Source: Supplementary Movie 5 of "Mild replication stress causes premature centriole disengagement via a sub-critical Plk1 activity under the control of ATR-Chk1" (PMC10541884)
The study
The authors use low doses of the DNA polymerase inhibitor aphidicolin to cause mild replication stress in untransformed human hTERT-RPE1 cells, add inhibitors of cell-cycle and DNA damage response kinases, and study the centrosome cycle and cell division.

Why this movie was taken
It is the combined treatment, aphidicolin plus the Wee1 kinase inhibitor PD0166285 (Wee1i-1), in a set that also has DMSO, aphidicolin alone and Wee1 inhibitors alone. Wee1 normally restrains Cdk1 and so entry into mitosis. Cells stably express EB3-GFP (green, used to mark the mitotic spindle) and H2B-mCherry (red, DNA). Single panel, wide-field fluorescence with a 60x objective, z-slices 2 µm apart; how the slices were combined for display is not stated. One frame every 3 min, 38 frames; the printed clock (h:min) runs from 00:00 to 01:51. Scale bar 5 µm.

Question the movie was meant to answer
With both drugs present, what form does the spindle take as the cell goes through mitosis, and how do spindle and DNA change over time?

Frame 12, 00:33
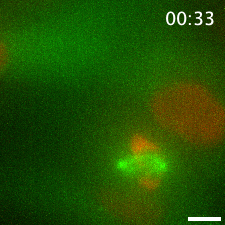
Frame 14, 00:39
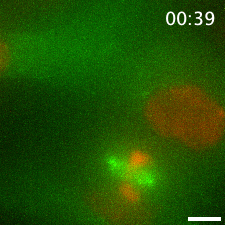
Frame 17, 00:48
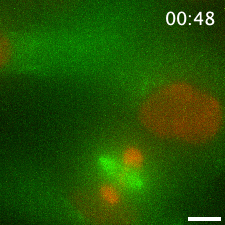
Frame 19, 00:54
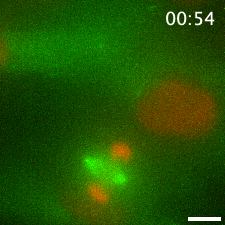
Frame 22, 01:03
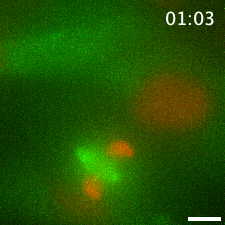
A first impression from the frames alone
The main chromatin leaves the spindle as two masses, and no plate forms. Frames: a hollow H2B loop around the spindle becomes two rounded masses joined by a strand. The strand thins and is gone by 00:54. The masses then flank a nearly continuous EB3 bar, about 7 µm apart across the pole axis, until at least 01:03. Established: cells forced into mitosis with unreplicated DNA can keep centromere fragments on the spindle while bulk chromatin is displaced, and other Wee1 inhibition has been reported to separate kinetochores from the main chromosome mass. Inference: mild replication stress plus loss of the Wee1 brake may have caused similar exclusion here. The unusual part is two compact, similar masses instead of scattered fragments. The main alternative is a chromosome ring cut by the focal plane, which would also give two masses beside a spindle.

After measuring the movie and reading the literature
Chromosomes gather beside the spindle, not on it
In one human cell given a DNA-copying inhibitor and a drug that removes a brake on division, the chromosomes gathered as two compact clumps on the flanks of a two-poled spindle, and each clump later became a separate small nucleus.

First, the limits. This is one cell: 1 of 1 with this drug pair, 1 of 6 across all movies. The other combined-treatment cell, with Wee1i-2, forms a proper plate. Raw z-slices, centromere markers and EdU, which would settle the matter, are not available.

A dividing cell normally gathers its chromosomes into a plate across the spindle. This cell, under aphidicolin plus PD0166285, does not. Chromatin first loops round a short two-pole spindle. The loop thins to a strand joining two clumps, gone by 00:54. In frames 18-22 the clumps lie 7.0-7.3 µm apart, on a line 78-90 degrees from the pole axis, flanking an EB3 bar 7-8 µm long. Chromatin then covers 0.00-0.03 of the spindle area, rising to 0.10-0.12 in frames 23-24, against 0.33-0.68 at metaphase in the five other movies. The observation is confirmed.

The serious rival is a chromosome ring cut by the focal plane. Rings are normal early in mitosis; the Wee1i-1 cell shows one before its plate. Focus also drifted while the strand vanished, and integrated H2B cannot tell retraction from defocus. But a simulated uniform ring leaves at least a third of peak brightness at the centre, and over five times the light outside; frames 19-22 show 0.20-0.22, and 0.7-1.4 times. No ring reappears, and each clump becomes a small nucleus. Two real bodies are more likely; an uneven ring was not simulated and remains possible. Anaphase is unlikely: the bar's ends trace back to the early poles, and the clumps approach to 4.2 µm before exit.

Why chromatin left is inferred. Wee1 loss is known to part kinetochores from the chromosome mass in prematurely mitotic HeLa cells (PMC5650293). Low H2B, about a third to a half of a neighbour's, would fit under-replication, but focus and expression could produce it. Nuclear size matches other Wee1-inhibited cells and gives no support.

The paper uses this cell to show suppressed multipolarity. Fig. 3A shows the two clumps in its DNA insets, unremarked; Fig. S2A was not available.

Verdict: a real event in one cell, best read as a new case of a known mitotic defect. What is left as new is the paired, symmetric geometry, which I did not find in the papers opened; the classic papers on this defect could not be opened. Centromere, H2B and EdU imaging of many cells would decide.

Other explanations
1. Chromosome ring cut by the focal plane, about 0.22. For: a loop is seen in frames 10-13; rings are normal in prometaphase (the Wee1i-1 cell has one in frames 8-10 before its plate); focus drifts while the strand vanishes, and separation falls to 4.2 µm as the neighbour returns to focus. Against: midline H2B in frames 19-22 is below the uniform-ring prediction; no ring or plate reappears as focus and EB3 shape change; two compact nuclei follow. A ring with thin front and back arcs was not simulated and is not excluded.
2. Anaphase with the bar as a midzone, about 0.05. Against: the bar's ends trace back to the two foci of frame 9; the masses arise from the equatorial loop, lie across the pole axis, and approach to 4.2 µm before exit.
3. Ordinary delayed congression in a tilted cell, below 0.05. Against: no plate in frames 10-24, with the spindle present.
4. Attachment failure with intact kinetochores, without under-replication. Not separable with these markers; about 0.2 of the total probability.
5. Saturation, splicing or bleaching. Against: no saturated pixels in the masses, continuous motion, no progressive loss of integrated H2B.

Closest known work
Nearest opened: PMC5650293. MK-1775 or Wee1 siRNA in HeLa, cells released from G1/S: centromeres and Rod cluster away from the main chromosome mass; most live cells failed to align chromosomes and exited mitosis abnormally. Same: Wee1 loss, failed alignment, and (shown there, only inferred here) kinetochores parted from bulk chromatin. Differs: HeLa, other inhibitor, no aphidicolin, centromere markers. Left as new: two similar masses flanking a nearly bare bipolar spindle, each forming a nucleus, in one RPE1 cell; not described in the passages read.
PMC6039720 (opened): CDC6-depleted RPE cells enter mitosis with half the DNA and few anaphases; chromatin geometry not described in the passages read.
PMC10652759 (opened): PD166285 at the same 500 nM in HeLa; attributes centromere fragmentation to Adavosertib; no matching geometry found.
PMC6756125 (opened): Cdk1-AF mouse fibroblasts, mitotic events in S phase and chromosome fragmentation; different system.
Beeharry 2013 and Brinkley 1988: known only through PMC5650293's citations, not found by search, not opened. They may already show this geometry.

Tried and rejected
Pre-mitotic nuclear area as a sign of early S phase: not specific. H2B total as DNA content: suggestive only. Integrated H2B as proof that the strand retracted: wide-field light is also kept on defocus, so it does not discriminate. Aphidicolin + Wee1i-2 as a repeat: the merge looked similar, but the red channel shows a solid plate. Anaphase: rejected by axis and bar ends. First overlap script failed, rerun as a check.

